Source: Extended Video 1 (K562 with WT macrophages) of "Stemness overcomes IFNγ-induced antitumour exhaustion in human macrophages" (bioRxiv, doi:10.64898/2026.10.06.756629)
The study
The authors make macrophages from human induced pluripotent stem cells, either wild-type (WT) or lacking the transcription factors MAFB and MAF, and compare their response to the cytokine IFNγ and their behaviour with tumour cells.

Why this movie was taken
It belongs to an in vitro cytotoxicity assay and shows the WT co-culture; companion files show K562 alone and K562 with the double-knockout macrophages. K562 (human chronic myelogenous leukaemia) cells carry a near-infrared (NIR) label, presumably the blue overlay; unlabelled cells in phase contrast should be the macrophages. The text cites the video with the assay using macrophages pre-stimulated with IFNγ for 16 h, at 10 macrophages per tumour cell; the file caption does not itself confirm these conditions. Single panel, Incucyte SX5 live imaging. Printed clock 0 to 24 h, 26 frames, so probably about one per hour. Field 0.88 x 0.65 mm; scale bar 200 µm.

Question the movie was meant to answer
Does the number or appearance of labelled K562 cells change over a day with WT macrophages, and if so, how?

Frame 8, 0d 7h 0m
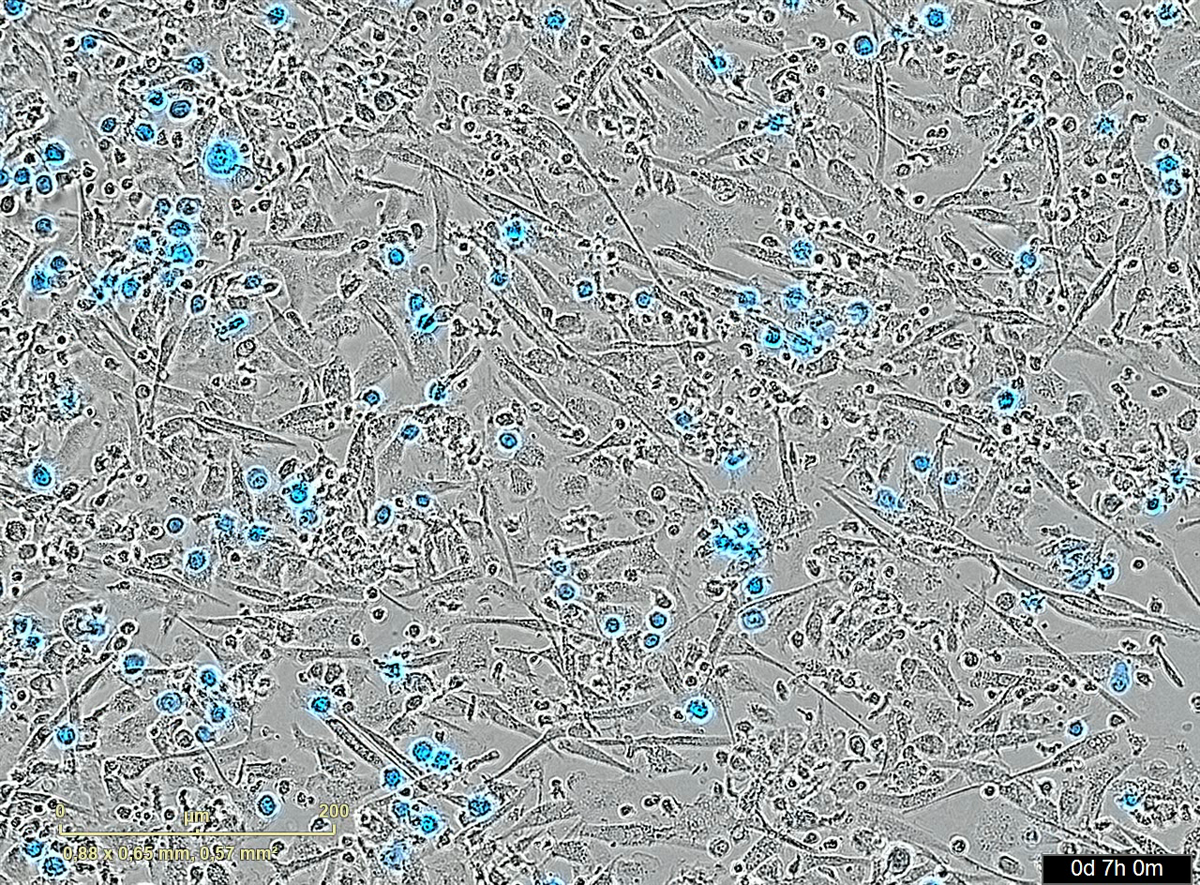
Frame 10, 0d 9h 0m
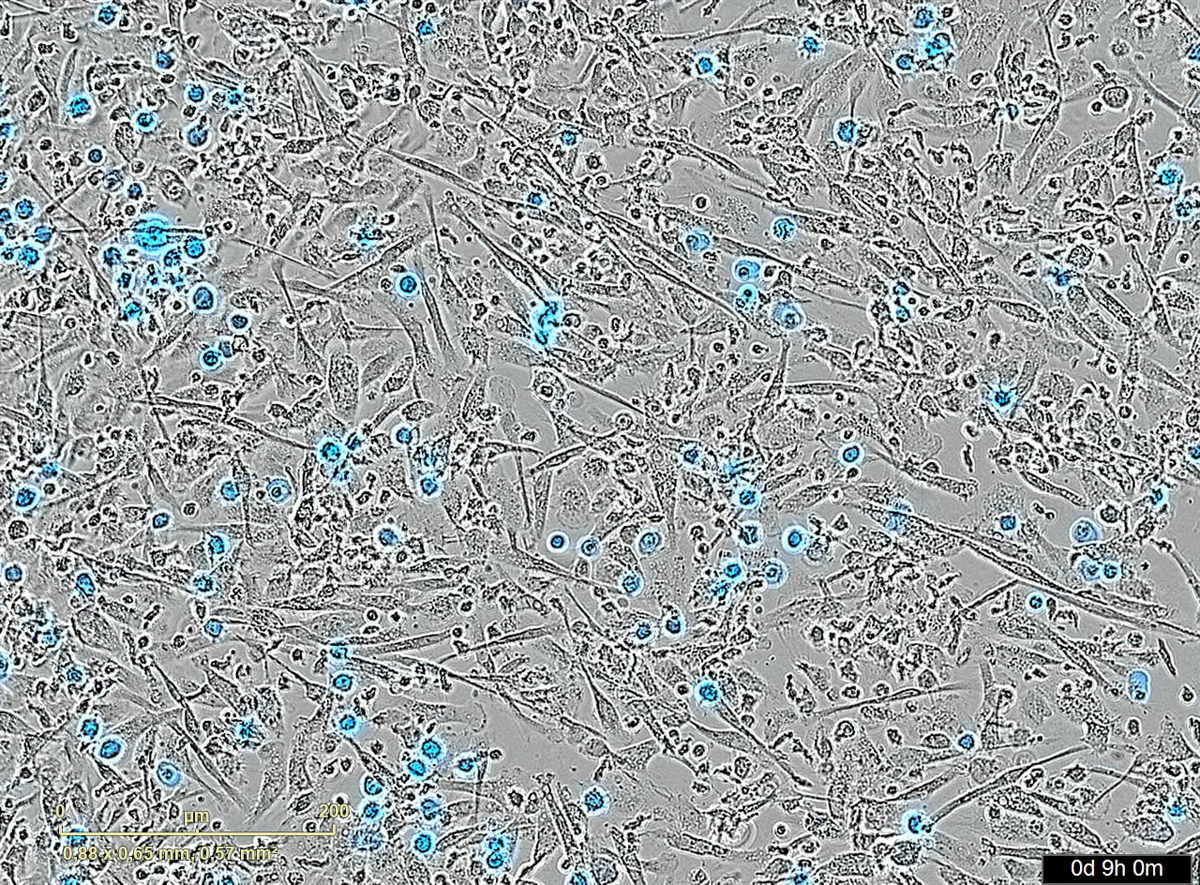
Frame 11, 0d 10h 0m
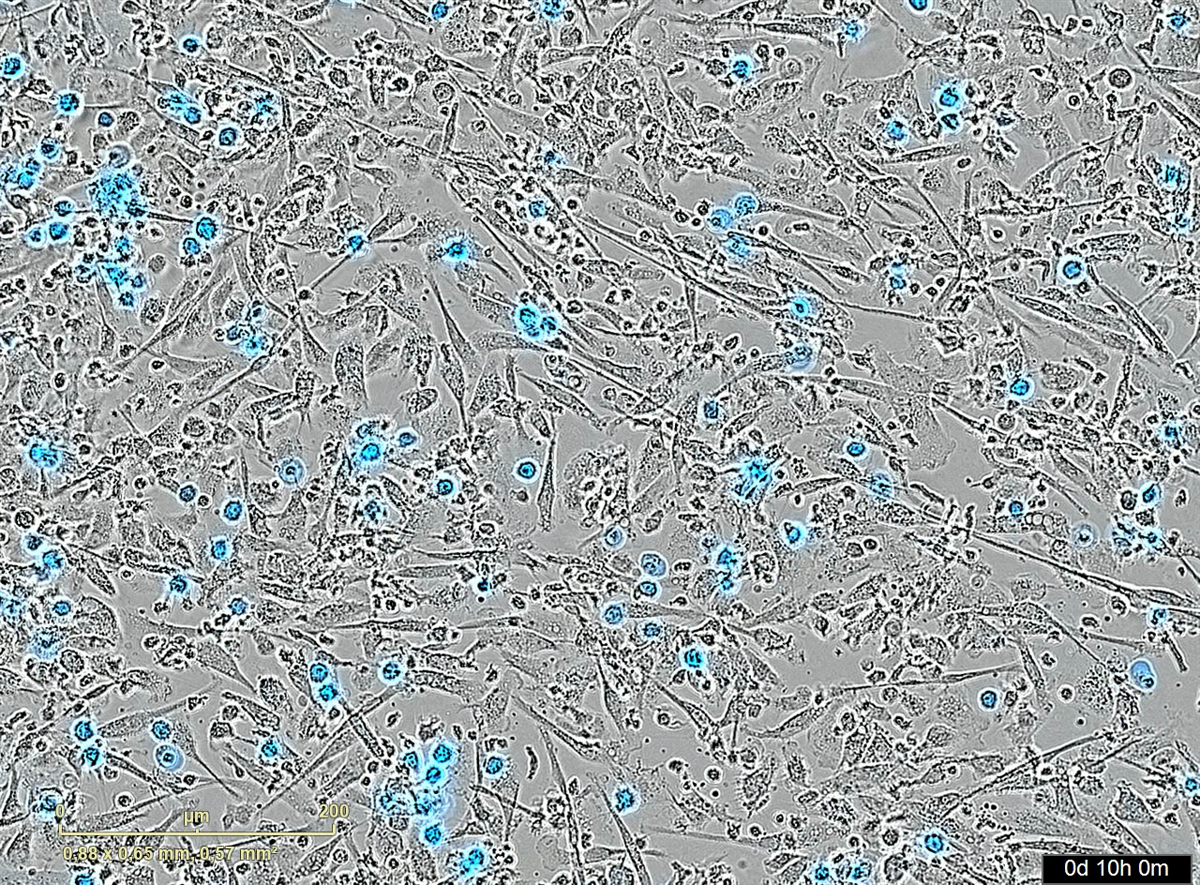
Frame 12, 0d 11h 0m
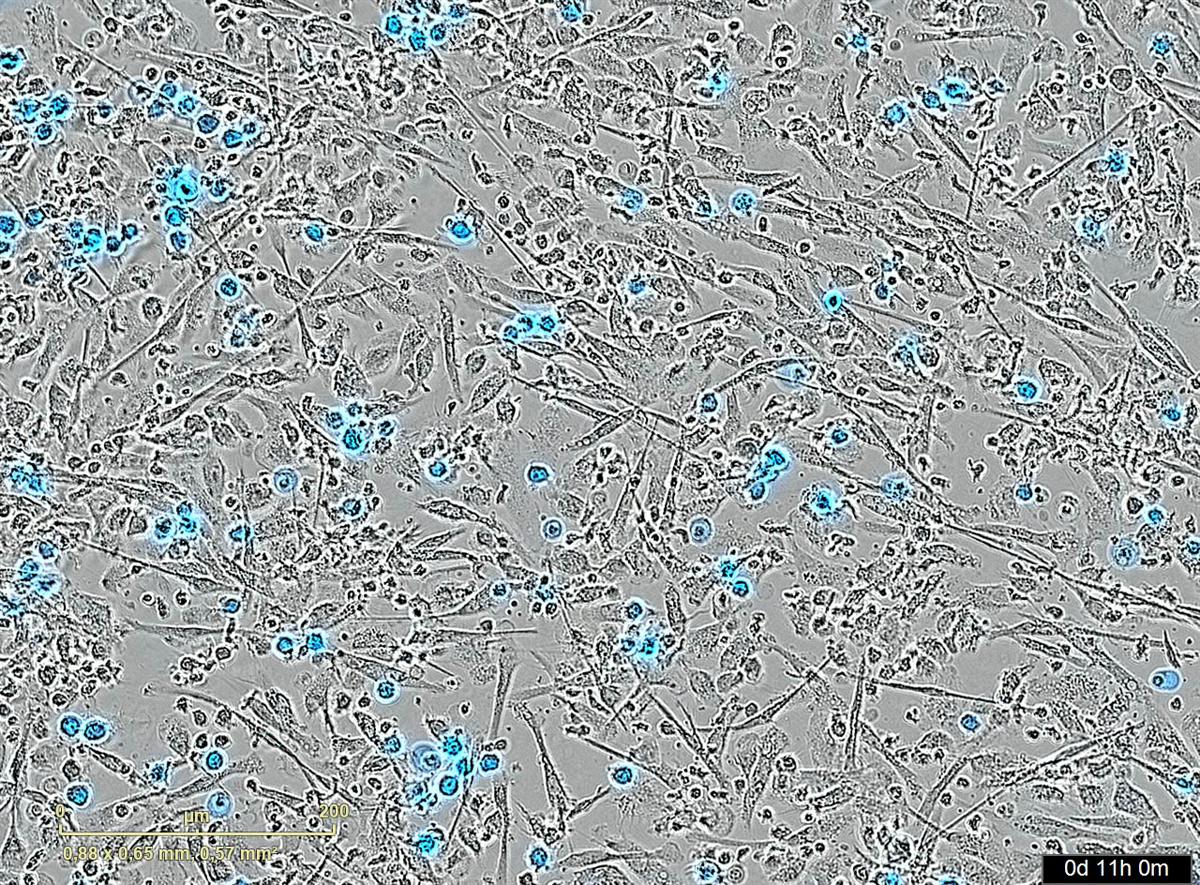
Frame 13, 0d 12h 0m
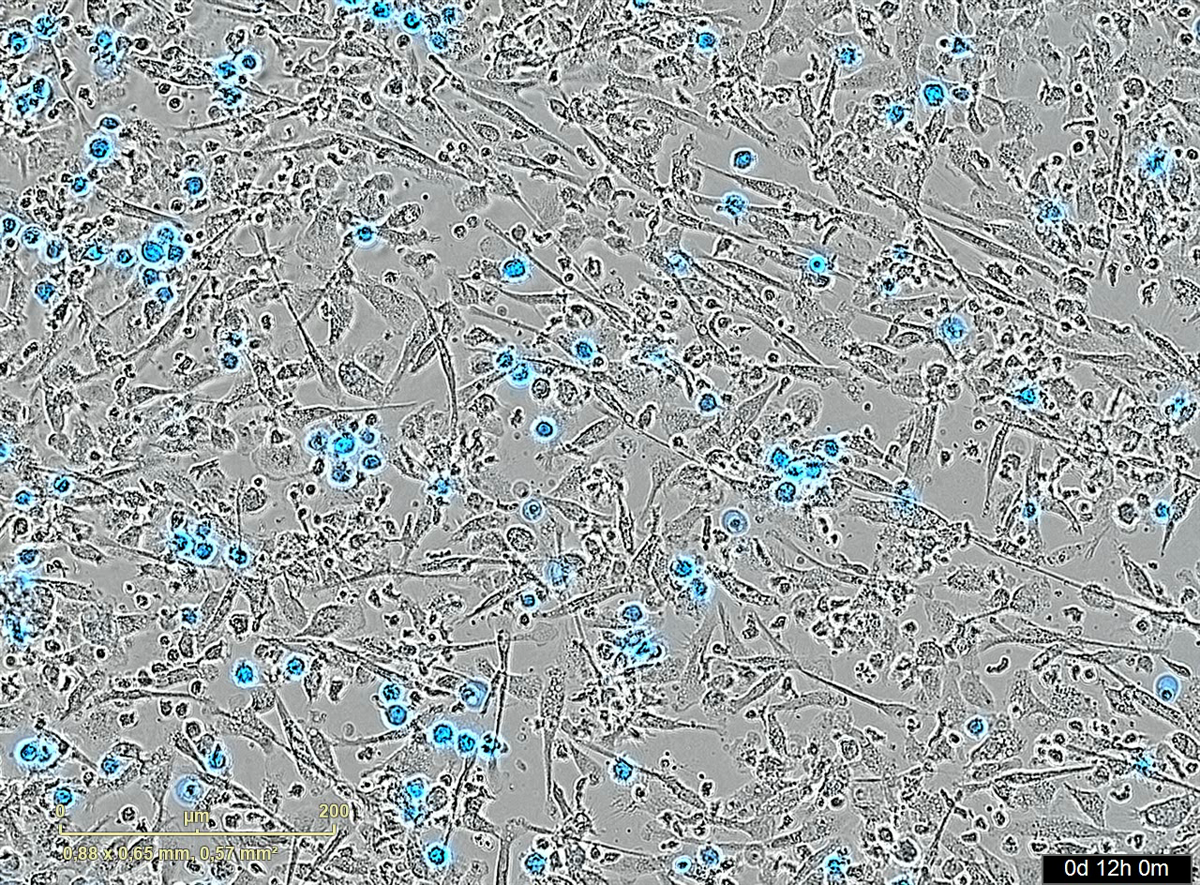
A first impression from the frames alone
A K562 cell stays swollen with its label intact for about six hours, then loses it within one hour. Frames: the cell is round at 6 h, bulges at 7 h, forms a smooth bubble with a dense core by 9 h, and keeps its measured label to 13 h. By 14 h only a faint remnant lies nearby, with about four fifths of the label gone, and no macrophage is seen engulfing it. Known: membrane swelling and rupture mark lytic death in other cells. Inference: a long interval in which volume control has failed but the membrane holds a large label. That is slow for classic pyroptosis, and would fit secondary necrosis, oncosis or a slow necroptotic course. An hourly gap leaves detachment of the intact cell possible.

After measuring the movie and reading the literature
One dying leukaemia cell kept its label for hours
One leukaemia cell cultured with macrophages pushed out a smooth bubble, kept its fluorescent label for about seven hours and then lost about two thirds of it within one hour; similar bubbles are common with the more lethal mutant macrophages and were not seen in sampled cells without macrophages, but this exact long-then-sudden course was followed in only this one cell.

No dye, caspase reporter, inhibitor or fast imaging exists here, so the cause of death and the act of rupture are untested. What is seen is this. With WT macrophages, one K562 cell near the right edge is round at 5 h, bulges at 6 h, forms a smooth bubble beside a small dense core, and is a labelled sphere with an off-centre core at 13 h. Its label stays at 42.3-45.4 thousand units from 6 to 13 h and is 15.4 thousand at 14 h, a 64% loss (72% by segmentation). A pale ghost with a clumped core lies nearby at 14 h and is gone at 15 h. The loss is nearer two thirds than four fifths, and outline area hardly grows, so herniation is shown, not net swelling.

How general is it? By eye, 0 of 96 tiles of K562 alone show such bubbles, roughly 8-12 of 96 with WT macrophages and about half of 81 with DKO macrophages (one field each, unblinded, cells may recur). Two of seven tracked DKO bubbles lost most label within an hour and left a ghost, but were watched for only 2-3 h beforehand. One DKO bubble lasted at least nine hours and faded gradually by about half. Four tracks give no resolved ending. A second WT bubble could not be followed reliably. So bubbles repeat, sharp loss repeats in two cells, long duration in one, and the complete long-flat-sudden course is a single cell.

The best reading is slow lytic death in which the membrane retains a protein for hours and then fails in place. Drift of the intact cell out of view remains possible because the edge is close; bleaching or scaling is unlikely. A protein label does not report small pores, so the interval cannot rule out pyroptosis; secondary necrosis is only a first guess.

The paper counts label-positive cells; Fig. 5, Extended Data Fig. 6 and the passages read do not describe this. The nearest work has bubble herniations that burst through NINJ1 and persist when it is blocked; ballooning in GSDME-driven secondary necrosis is also known. What is left is the setting and one timed cell. It is tempting to say that label counts lag death: DKO label area peaks at 8 h when bubbles are common. But area is not a count, and the paper's DKO count is already falling by 8 h. That lag is a hypothesis for imaging every few minutes with a permeability dye and caspase reporter.

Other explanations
1) Intact bubble left the field and the ghost is another cell, about 15%. For: cells move 10-25 px per hour and this one was about 30 px from the edge. Against: ghost appears close by that hour; 2 DKO tracks away from the edge change the same way.
2) Macrophage uptake at 13-14 h, about 5%: no macrophage covers the ghost at frame 15. Uptake or drift of the ghost by frame 16 is open.
3) Bleaching, focus or display scaling, under 5%: field unchanged, core still resolved.
4) Spontaneous K562 death, cause not macrophages, about 15% (this concerns cause, so it adds to rather than competes with the reading): 0 of 96 tiles in K562 alone, but one field, three time points, tiles not independent.
5) Gasdermin-driven death with delayed rupture, oncosis, necroptosis: not separable here; only immediate rupture is contradicted.

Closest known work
Nearest: PMC10307625 (opened): pyroptotic macrophages form bubble-like herniations that burst through NINJ1 into shrunken corpses, and stay as persistent bubbles when NINJ1 is blocked. Same: bubble, then burst to a corpse. Left as new: only the setting (K562 with human iPSC macrophages) and one timed cell; no mechanism.
PMC5216131 (opened): GSDME ballooning in secondary necrosis, with time-lapse. Different cells and trigger.
PMC8720079 (opened): gradual, size-dependent permeabilisation in anti-Fas L929 cells, longer sublytic phase without GSDME, dextran loss mainly once dye-positive. No effector cell.
PMC10657445 (opened): swelling activates NINJ1; large-molecule release after metabolic death.
PMC12401683 (opened): NINJ1 in lysis of apoptotic bodies.
PMC2645013 (opened): macrophages kill engineered glioma cells by swelling and lysis over many hours through ROS and BK channels; no single-cell label timing.
PMC4820656 (opened): NK killing of K562 scored by dye loss; passages read do not describe hours-long bubbles.
Search only: PMC4449231, PMC9043813, PMC12697764.

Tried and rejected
Automatic bubble counter: failed controls. First form found 0-3 per frame in the bubble-rich DKO movie and up to 13 in K562 alone; retuned forms still gave K562 alone as many as the co-cultures (up to 25). Replaced by tiles scored by eye, unblinded, 3 frames per movie, the same cell may recur.
DKO tracking: 7 usable tracks; 0 and 2 involve merging or crowding; 1-4 end by the linking rule, not by label loss; only 5 and 6 end in observed loss. No mean lifetime is claimed.
Second WT bubble: dropped as a replicate, merged segmentation and non-monotonic disc values. An earlier draft counted it as a repeat; withdrawn.

